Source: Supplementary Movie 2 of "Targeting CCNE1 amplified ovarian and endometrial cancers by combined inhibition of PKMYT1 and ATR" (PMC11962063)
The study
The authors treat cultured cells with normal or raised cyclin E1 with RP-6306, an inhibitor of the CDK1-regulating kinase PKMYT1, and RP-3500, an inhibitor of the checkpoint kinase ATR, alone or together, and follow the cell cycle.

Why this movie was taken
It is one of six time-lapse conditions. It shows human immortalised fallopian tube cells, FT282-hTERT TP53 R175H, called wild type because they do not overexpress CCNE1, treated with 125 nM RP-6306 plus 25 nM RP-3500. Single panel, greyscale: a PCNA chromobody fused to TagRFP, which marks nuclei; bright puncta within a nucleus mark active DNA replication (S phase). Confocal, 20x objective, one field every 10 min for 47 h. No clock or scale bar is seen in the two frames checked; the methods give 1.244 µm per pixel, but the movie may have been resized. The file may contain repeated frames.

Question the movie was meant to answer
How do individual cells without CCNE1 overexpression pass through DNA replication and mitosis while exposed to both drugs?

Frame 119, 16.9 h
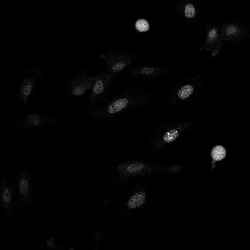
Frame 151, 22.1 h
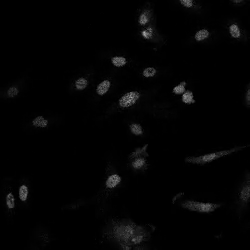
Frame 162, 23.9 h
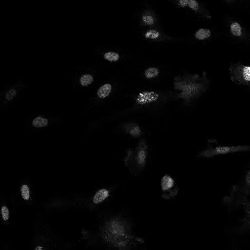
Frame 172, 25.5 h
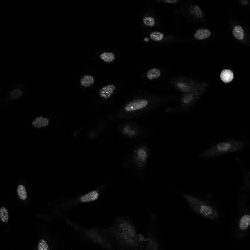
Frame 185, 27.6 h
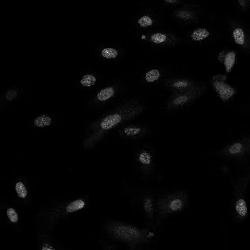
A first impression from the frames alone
A micronucleus-like body separates from an interphase nucleus hours after division, following PCNA-bright patches. Seen: the mother divides near 17.6 h. One daughter carries bright, uneven PCNA patches at 22.1-24.1 h that its sister lacks. A bud is visible at its edge at 24.4 h, and a separate small body lies beside a smoother nucleus from 24.6 h. Established: micronuclei usually form at mitotic exit from lagging chromatin. Inference: separation nearly 7 clock hours after division raises the possibility of interphase nuclear budding of a damaged domain, with the patches marking PCNA loaded at repair or leftover synthesis. The mother entered mitosis within about 0.6 h of her last visible foci, so under-replicated DNA is a plausible source. The simpler reading is a micronucleus made at telophase and hidden until the stacked daughters flattened near 21 h.

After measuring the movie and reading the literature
A small nucleus-like body emerges after cell division
In one cell, about six hours after its mother divided, a small nucleus-like body came into view beside the nucleus; it may have formed at division and been hidden by the nucleus, or budded off later, and this movie cannot decide.

The tests that would decide when this body formed, a DNA marker and z-stacks through mitotic exit, cannot be run on this movie. What follows rests on one event in one cell.

The body itself is real. After removing 57 repeats, the movie spans 47.0 h from its first frame, so the reader's clock needs correcting. The mother's last replication foci are at about 15.8 h, she is round at 16.3 h, and two daughters are present at 16.8 h. The daughter nuclei overlap until about 20.1 h. The lower one then carries a bright patch: peak-to-median 1.43-1.89 against 1.16-1.34 in its sister. A lobe appears from 22.2 h, and by 22.8 h a small body stands clear, with about a tenth of the nucleus's signal. It is followed for 11 h. The delay is about 6 h, not nearly 7.

When it formed is not shown. I lean, at about 60%, to a micronucleus made at division and hidden over its nucleus. A single plane with a low-aperture lens would let such a body add to the nucleus as a bright patch (inference). The nucleus becomes more even once the body is out. In the untreated movie, one small body is lost from view at its nucleus twice and seen again elsewhere.

Several measurements speak against this. The untreated body is hidden for only 10-20 min at a time, whereas here 2.5 h is needed. The lobe looks like a bud. The body moves about 5 pixels away from the patch's last position while the nucleus moves the other way. The nucleus has other bright spots, and after baseline the patch holds only about a third of the body's signal. Interphase budding therefore keeps about 27%, and a late-detaching mitotic bud about 10%. Signal totals around separation fit all of these. Repair or leftover synthesis in the patch is untested.

The sequence was found in 0 of 5 other movies, by a detector that picks up even this body late. The body later dims before and during the daughters' S phase; rupture, poor import and drift out of plane all remain possible.

The source paper reports about 2% of wild-type fixed cells with micronuclei across the doses plotted, so one is within ordinary background. In the passages read it does not time them in the movies. Late-appearing micronuclei, buds arising long after mitosis and rare buds that detach were filmed under replication stress in 2010, and interphase budding in 2011. This is one ambiguous example of a known kind.

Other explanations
1. Interphase budding and pinching off: about 27%. For: arc-shaped lobe then detachment in 20-40 min, body moving away from the nucleus, known under replication stress. Against: bud-to-micronucleus conversion is reported as rare; no DNA, lamin or z data; total signal near separation fits both readings.
2. A mitotic bud or bridge-linked micronucleus that detaches late: about 10%. For: arc; published kind. Not separable here from 1.
3. Debris from another cell: about 3%. Against: the lobe arises at the nucleus edge and its signal was within the nuclear outline; it stays near the pair for 11 h.
PCNA patch as repair or leftover synthesis: untested; overlap or a folded early-G1 nucleus would look the same. Noise, bleaching and splices are excluded by persistence, by the sister nucleus and by removing repeats.

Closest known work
Nearest: PMC2851613 (opened), live HeLa H2B-GFP under low hydroxyurea. Most micronuclei appear just after mitosis, some long after; 147/344 buds arise long after mitosis (one at 10 h); rare buds become micronuclei. Same: replication stress, late appearance. Differs: DNA marker, drug, cell type. What is left as new: only the drug pair and a PCNA-bright patch beforehand, in one cell.
PMC3206950 (opened): interphase budding coupled to membrane blebs in COLO 320DM, with lamin B1 and DNA live. Differs: double minutes, stalk and lamina seen.
PMC9046089 (opened): same reporter and FT282 cells with RP-6306; micronuclei in CCNE1-high cells. No late separation in the passages read.
PMC8080619 (opening only): review of micronucleus rupture, one possible reading of the dimming.

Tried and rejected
Signal conservation as a test of budding: holds near separation but both readings predict it. Patch excess against body signal: about a third after baseline, so weak. Stationary body uncovered by a moving nucleus: only partly holds, since the body also moves left by about 5 px. Untreated body as an overlap test: small brightening, ranges overlap, body too dim (about 300 of 9,000 units). Dimming as rupture or failed import: the fall is real, drift out of plane not excluded. Counting late micronuclei by condition: too few tracks and an insensitive detector. Other Movie 2 tracks (frames 173-191, 256-269): not seen as separating bodies at the scale viewed.

